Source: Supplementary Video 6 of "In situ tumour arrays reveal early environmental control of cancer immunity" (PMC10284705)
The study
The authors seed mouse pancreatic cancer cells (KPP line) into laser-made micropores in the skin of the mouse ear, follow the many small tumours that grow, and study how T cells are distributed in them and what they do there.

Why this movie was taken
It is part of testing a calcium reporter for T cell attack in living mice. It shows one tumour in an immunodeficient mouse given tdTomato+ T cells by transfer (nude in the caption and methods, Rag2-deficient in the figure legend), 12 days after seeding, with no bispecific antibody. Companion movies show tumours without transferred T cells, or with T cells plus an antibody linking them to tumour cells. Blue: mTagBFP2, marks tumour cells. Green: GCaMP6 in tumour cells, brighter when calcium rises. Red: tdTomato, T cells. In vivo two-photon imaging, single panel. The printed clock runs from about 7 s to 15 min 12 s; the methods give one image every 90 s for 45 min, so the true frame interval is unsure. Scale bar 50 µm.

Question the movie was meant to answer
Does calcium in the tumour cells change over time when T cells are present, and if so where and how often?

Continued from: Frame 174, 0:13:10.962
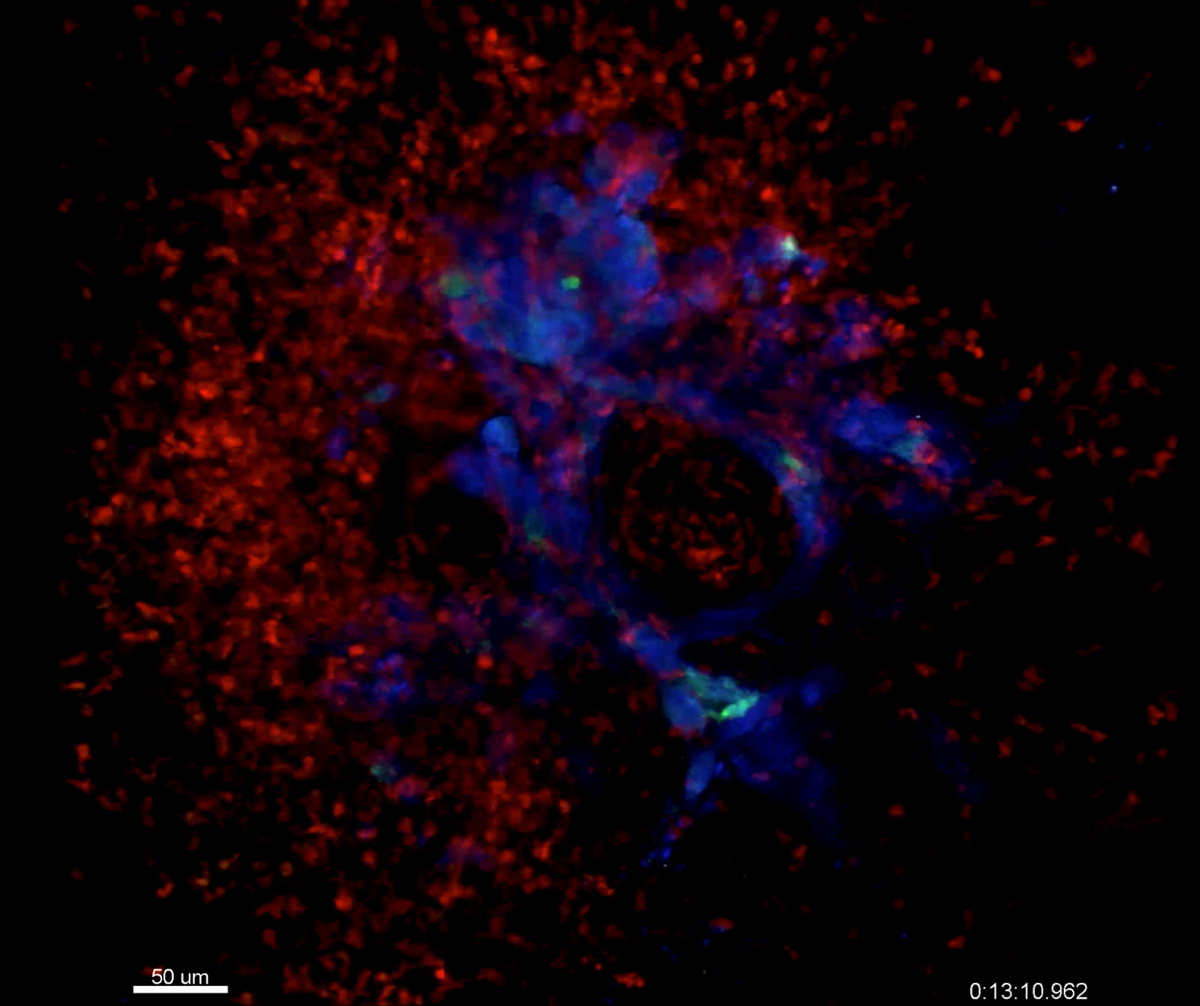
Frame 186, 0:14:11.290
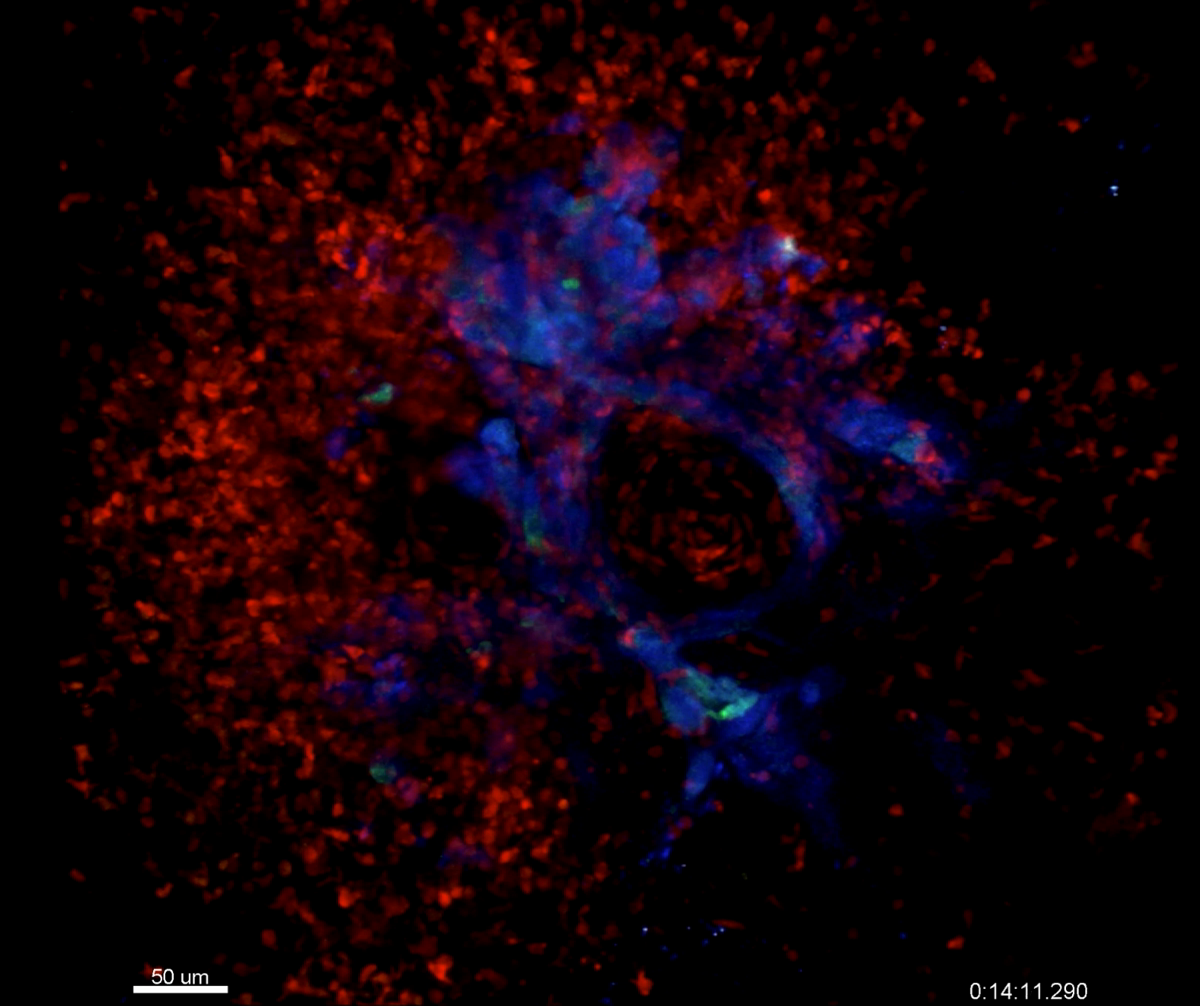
The nest-edge cell and the ring-wall site facing the outlying tumour group return to low GCaMP6, while the flank clump nearer the main nest brightens again. All three change in one step after at least 20 s without change, then hold for about 27 s. The ring wall and the clump keep their mTagBFP2 and the nest edge loses only about a tenth, so brief calcium rises that were cleared, and a fresh one in the clump, are the likeliest reading.

The clump and the nest-edge cell, about 70 µm apart, move in opposite directions here, but earlier they were bright together, so they are neither locked in step nor in strict alternation. Independent local fluxes explain this more simply than one common signal or a shift in depth.

The nest spot dims and a patch of higher GCaMP6 appears in the upper lobe. T cells rearrange in the same step and still border the clump, so perforin hits remain possible but unshown. The cluster below the ring is clearly dimmer than at the start, with under half its GCaMP6 left while its mTagBFP2 is kept, and no tumour cell visibly breaks up.

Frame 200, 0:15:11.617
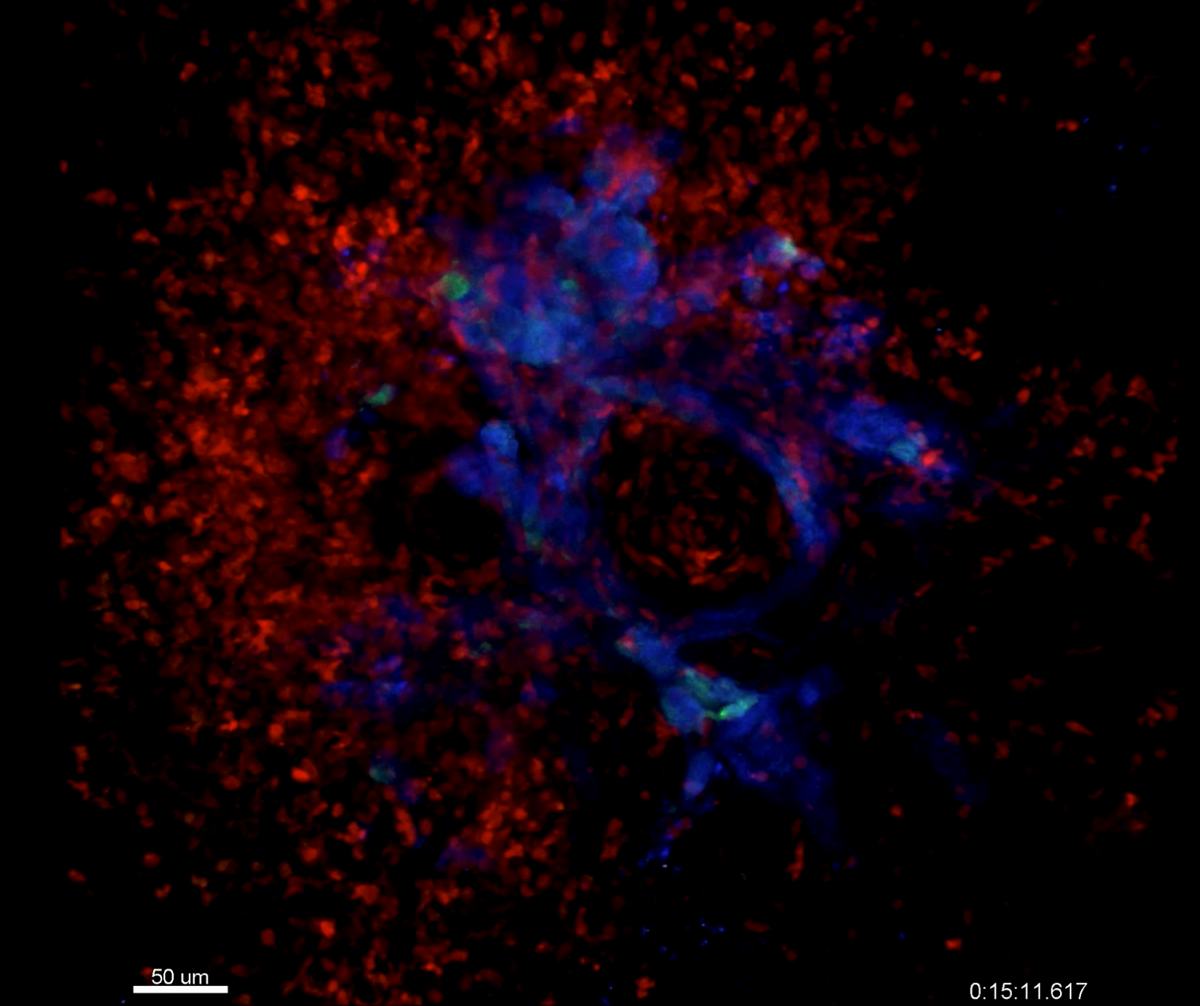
The tumour cell at the nest edge facing the dense T cell flank raises its calcium yet again, so a cell there remains intact and responsive. The flank clump and nest spot first dim. Then, in a later step, GCaMP6 returns as a rounded, roughly 15 µm signal at the nest edge and holds for at least 13 s of clock time. Counting its weaker early flashes, this is about the sixth rise at this site.

The nest spot and clump brighten in that same step, the clump only partly, while mTagBFP2 at these sites hardly changes. T cells rearrange and border the nest edge, leaving sublethal perforin hits and store release unresolved.

Over the movie, brief calcium rises stayed confined to a small number of scattered cells despite abundant T cells, and no tumour cell visibly broke up. The strongest trend runs the other way: the cluster below the ring lost about 70% of its GCaMP6 signal while keeping its mTagBFP2. Another persistently bright cell beyond the nest lost only about a fifth, so bleaching alone does not explain it, and calcium there most likely declined. Whether T cells cause the brief rises needs the companion movies.

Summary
Transferred T cells surround and enter a small tumour in the mouse ear, packed densely along one flank, while only a few tumour cells show high calcium at any time. A tumour cell normally keeps cytosolic calcium low; perforin pores would let it in, but store release or stretch also raises it. A nest spot flashed before 1:20 and an upper-lobe patch at 1:20. From 2:27, GCaMP6 flickered in two small clumps on the T cell-rich flank; the farther one lit once, at 3:47. The clump nearer the nest rose at 2:27 and 3:07, then in alternate images from 5:35 to 11:17, and later fluctuated without fully clearing. A nest-edge cell lit weakly at 3:07 and more strongly at 7:29, 9:16, 12:03, 13:10 and 15:11. Cells beside the ring (9:49) and in its wall (12:03, 13:10) lit once each. mTagBFP2 stayed nearly constant through these changes and no cell visibly broke up, so they are reversible calcium rises, not cells moving through focus. The cluster below the ring, brightest at the start, declined steadily by about 70%.

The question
Largely answered for whether and where. GCaMP6 changes over time, locally, in about 15 sites (flank clumps, nest edge and interior, upper lobe, ring wall); most of the tumour stays dim. By one threshold there were 35 onsets in 25 true images. The same threshold gave 8 onsets at 6 sites in the companion tumour without T cells, and 289 at 90 sites with the bispecific antibody, in what looks like this same tumour. So there are more rises with T cells than without, and far fewer than under forced attack, but this compares single movies whose display settings may differ, and some rises occur without any T cell. True images came about every 37 s of clock time; if that is the stated 90 s, real durations are about 2.4 times longer, and rates and rhythms faster than this are invisible. Whether T cells cause the individual rises is not answered.

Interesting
1. The cluster below the ring, where T cells are sparse, held the strongest GCaMP6 and then lost about 70% of it while its mTagBFP2 stayed constant. Another persistently bright cell lost only about a fifth, so bleaching or drift is not enough; recovery from sustained calcium elevation is likely. In the antibody movie these cells are also dim at first, and a cell there flashes later. Test with a GCaMP6-to-mTagBFP2 ratio and a calcium-insensitive green control.

2. The flank clump switched on in every second image from 5:35 to 11:17, while neighbours amid equally dense T cells stayed dark. It may be a spontaneous oscillator, or be hit repeatedly without being killed: cultured melanoma cells survive about 90% of perforin calcium events, which last a median of 30 s (PMC8410835). The cycling is clear; its true period is not, because it sits at the sampling limit. Test with faster volumetric imaging, perforin-deficient T cells and a death reporter.

3. T cells occupy the ring's interior throughout, yet almost no tumour cells do, and many lie along curves, most clearly by 15:11. The space may be a skin structure or micropore whose matrix guides T cells but excludes tumour growth. The occupancy is certain, the guidance a guess. Isolated T cells outside the tumour mostly moved less than 2 µm between images, so many T cells here are slow. Test with collagen second-harmonic imaging, vessel labelling and T cell tracking.

